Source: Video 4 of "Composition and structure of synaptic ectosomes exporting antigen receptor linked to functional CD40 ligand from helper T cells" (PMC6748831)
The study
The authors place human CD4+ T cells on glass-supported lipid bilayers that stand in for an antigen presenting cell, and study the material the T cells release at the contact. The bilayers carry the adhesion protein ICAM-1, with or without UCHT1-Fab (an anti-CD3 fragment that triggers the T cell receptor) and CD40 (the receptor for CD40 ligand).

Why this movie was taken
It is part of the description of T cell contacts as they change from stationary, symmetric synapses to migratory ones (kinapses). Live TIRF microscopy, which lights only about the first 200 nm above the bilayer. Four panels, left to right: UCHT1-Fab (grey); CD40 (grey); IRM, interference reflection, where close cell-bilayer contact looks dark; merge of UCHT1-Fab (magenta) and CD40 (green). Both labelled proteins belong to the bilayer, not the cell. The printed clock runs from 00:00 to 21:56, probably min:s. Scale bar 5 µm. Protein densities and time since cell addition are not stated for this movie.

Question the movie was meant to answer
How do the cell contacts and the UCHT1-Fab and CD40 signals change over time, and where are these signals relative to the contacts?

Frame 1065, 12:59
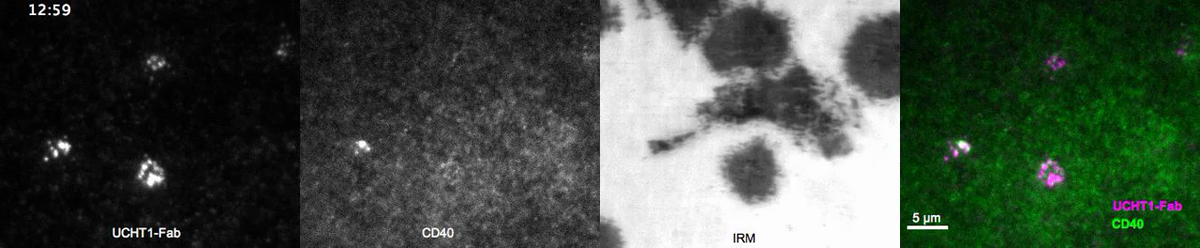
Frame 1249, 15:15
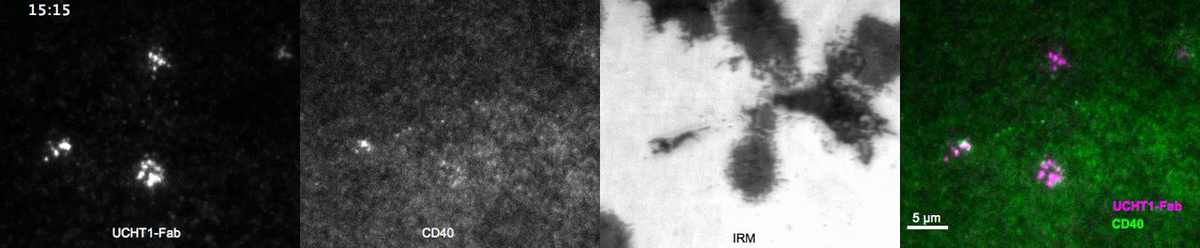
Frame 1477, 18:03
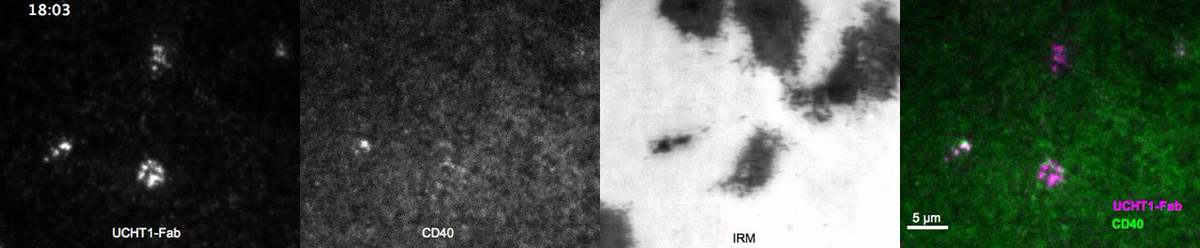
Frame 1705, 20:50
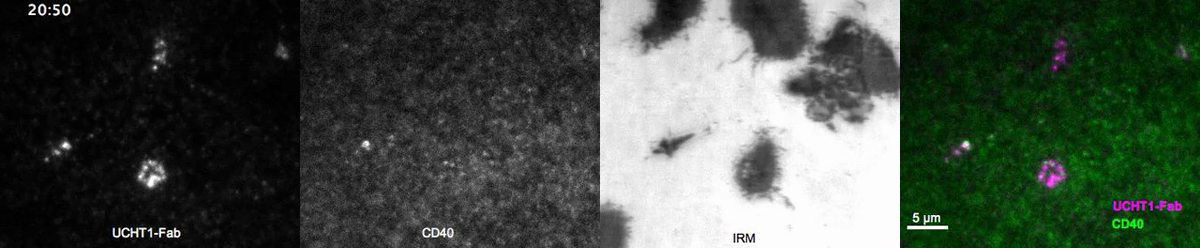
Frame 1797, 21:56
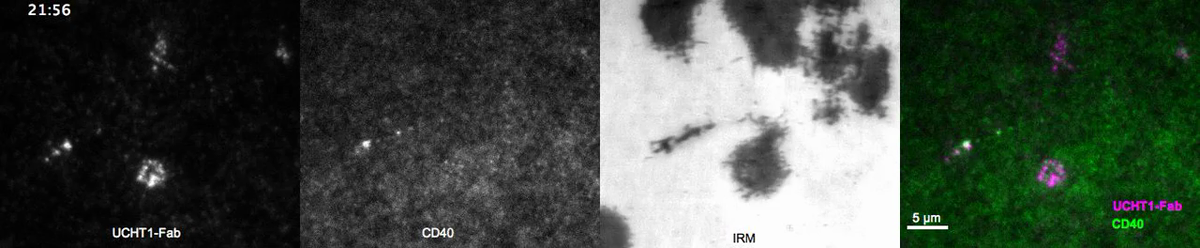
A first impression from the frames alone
A small punctum carrying both Fab and CD40 slides outward along the strand while the main deposit stays fixed. Seen: the faint double-labelled punctum leaves the patch from about 16:00, moves faster after about 19:35 and covers over 2 µm by 21:56, directed away from the patch. The kinapse body is by then over 10 µm away. Both labels belong to the bilayer, so the moving object is probably still gripping bilayer proteins as it moves. Inference: cargo may be carried on a membrane tether under tension, or a released vesicle may be dragged. A deposited, inert trail would not be expected to move this way.

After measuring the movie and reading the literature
Labelled speck creeps along a strand left behind
In one recorded case, after a T cell crawled away, a tiny speck holding two proteins from the artificial membrane left the abandoned deposit and travelled almost 3 µm in one direction along the thin strand the cell left, while the deposit stayed in place.

What cannot be settled comes first. There is one double-labelled punctum, on one strand, in one movie; membrane and actin labels are absent and the strand was not cut. The one available test of towing came out negative.

When a T cell breaks its synapse it leaves receptor-bearing vesicles on the bilayer. The first reader saw a small punctum carrying UCHT1-Fab and CD40 slide away from such a deposit. The motion is real. A kymograph gives a continuous Fab line leaving the patch near 15:45, joined clearly by CD40 from about 18:20. It covers 2.6-2.9 µm, creeping at 2 nm/s and then moving at about 13 nm/s after 19:35. Separate Fab and CD40 tracks stay 0.09 µm apart. Of 24 Fab spots followed by one tracker, it moves furthest; the median is 0.14 µm, and patch spots move 0.14 µm or less. This excludes drift and flow. Directionality holds without averaging (10 of 10 blocks forward), but the Brownian p-value ranges from 0.0007 to 0.010 by variance estimate, for a track chosen by eye.

Two single-label puncta also moved outward on the same axis: a Fab punctum for about 5 µm and a CD40 punctum for about 1.2 µm. Neither was seen leaving the patch, and the Fab one could be retraced only 3.6 µm. A third, faint one did not survive tracking. A CD40-only spot that I first treated as fixed moved 0.85 µm in the tracker.

The punctum's Fab signal roughly doubles while a static patch spot dims; CD40 rises, then falls back. The patch loses about a third of its Fab and nearly half its CD40 while the neighbouring cSMAC stays level. Capture, height change and disassembly are not separated.

The strand formed as the kinapse's rear attachment and its IRM contact keeps changing, so I infer residual cell membrane carrying a receptor cluster. But punctum speed does not follow distance to the kinapse-side mass (r=0.16) or to the larger cell (r=-0.10), and the strand's late outer end lies near the larger cell. Tension from the departed cell is therefore unsupported; flow or actin transport remain untested.

The paper already says ectosomes are partly dragged by kinapses and suggests BST2 as tether, without tracks in what I read. Figs 1, 1-S1 and 7 were viewed. Puncta moving along retraction fibres are known from migrasome work. The 2014 source of the dragging claim could not be opened. Videos 1 and 3 offer no strand to compare. What is left as new is one measured track: a real example of a known behaviour, with its driver unknown.

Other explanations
1. Actin-driven or membrane-flow transport in the strand rather than tension: compatible with absent towing coupling; untested (about 30%).
2. Larger neighbouring cell engages the strand and pulls: it is nearer (5-7 µm); against, r=-0.10. About 15%.
3. Chance or one-dimensional diffusion of a released vesicle on the strand: p=0.0007-0.010 by variance estimate, one track selected by eye. About 10%, higher than in my first version.
4. Stage drift or bilayer flow: about 1%; 24-spot median net 0.14 µm.
5. Successive separate puncta: about 2%; continuous kymograph.
6. Height change in the TIRF field explains the brightening only: 30-40%.

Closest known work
Nearest opened: PMC6748831 (source): states dragging of ectosomes behind kinapses. Left as new: one measured track of a double-labelled punctum leaving a deposit, with speeds, and no coupling to the cell's distance.
PMC9950420 (opened): puncta move along retraction fibres, coalesce and become growing swellings; same geometry, no T cell and no bilayer ligands.
PMC7617726 (opened): migrasome and retraction fibre review; passages read give no T cell strand transport.
PMC12936205 (opened): about 40% of motile TCR microclusters move outward in primary T cell synapses at about 38 nm/s; intact synapses, faster.
PMC9203538 (opened): vesicular tracks left by migrating T cells; no motion in passages read.
PMC6128830 (opened): TCR-rich microvillar particles and bridges; no tracked cargo in passages read.
Choudhuri 2014, PMC3949170: not openable; may already show this.

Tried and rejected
Rejected: drift, bilayer flow and successive puncta. Unbiased diffusion is disfavoured, not excluded (p up to 0.010). Towing coupling sought and not found. Withdrawn from my first version: the faint third Fab mover, the claim that clusters leave "one by one" and selectively, the Brownian p=0, and the CD40-only spot as a fixed reference. Control rays at five angles show no comparable double-labelled track. A split of the early Fab punctum from a CD40 spot is weak in 2D and is not claimed. One script stopped with an error partway; its remaining tests were rerun in a check.

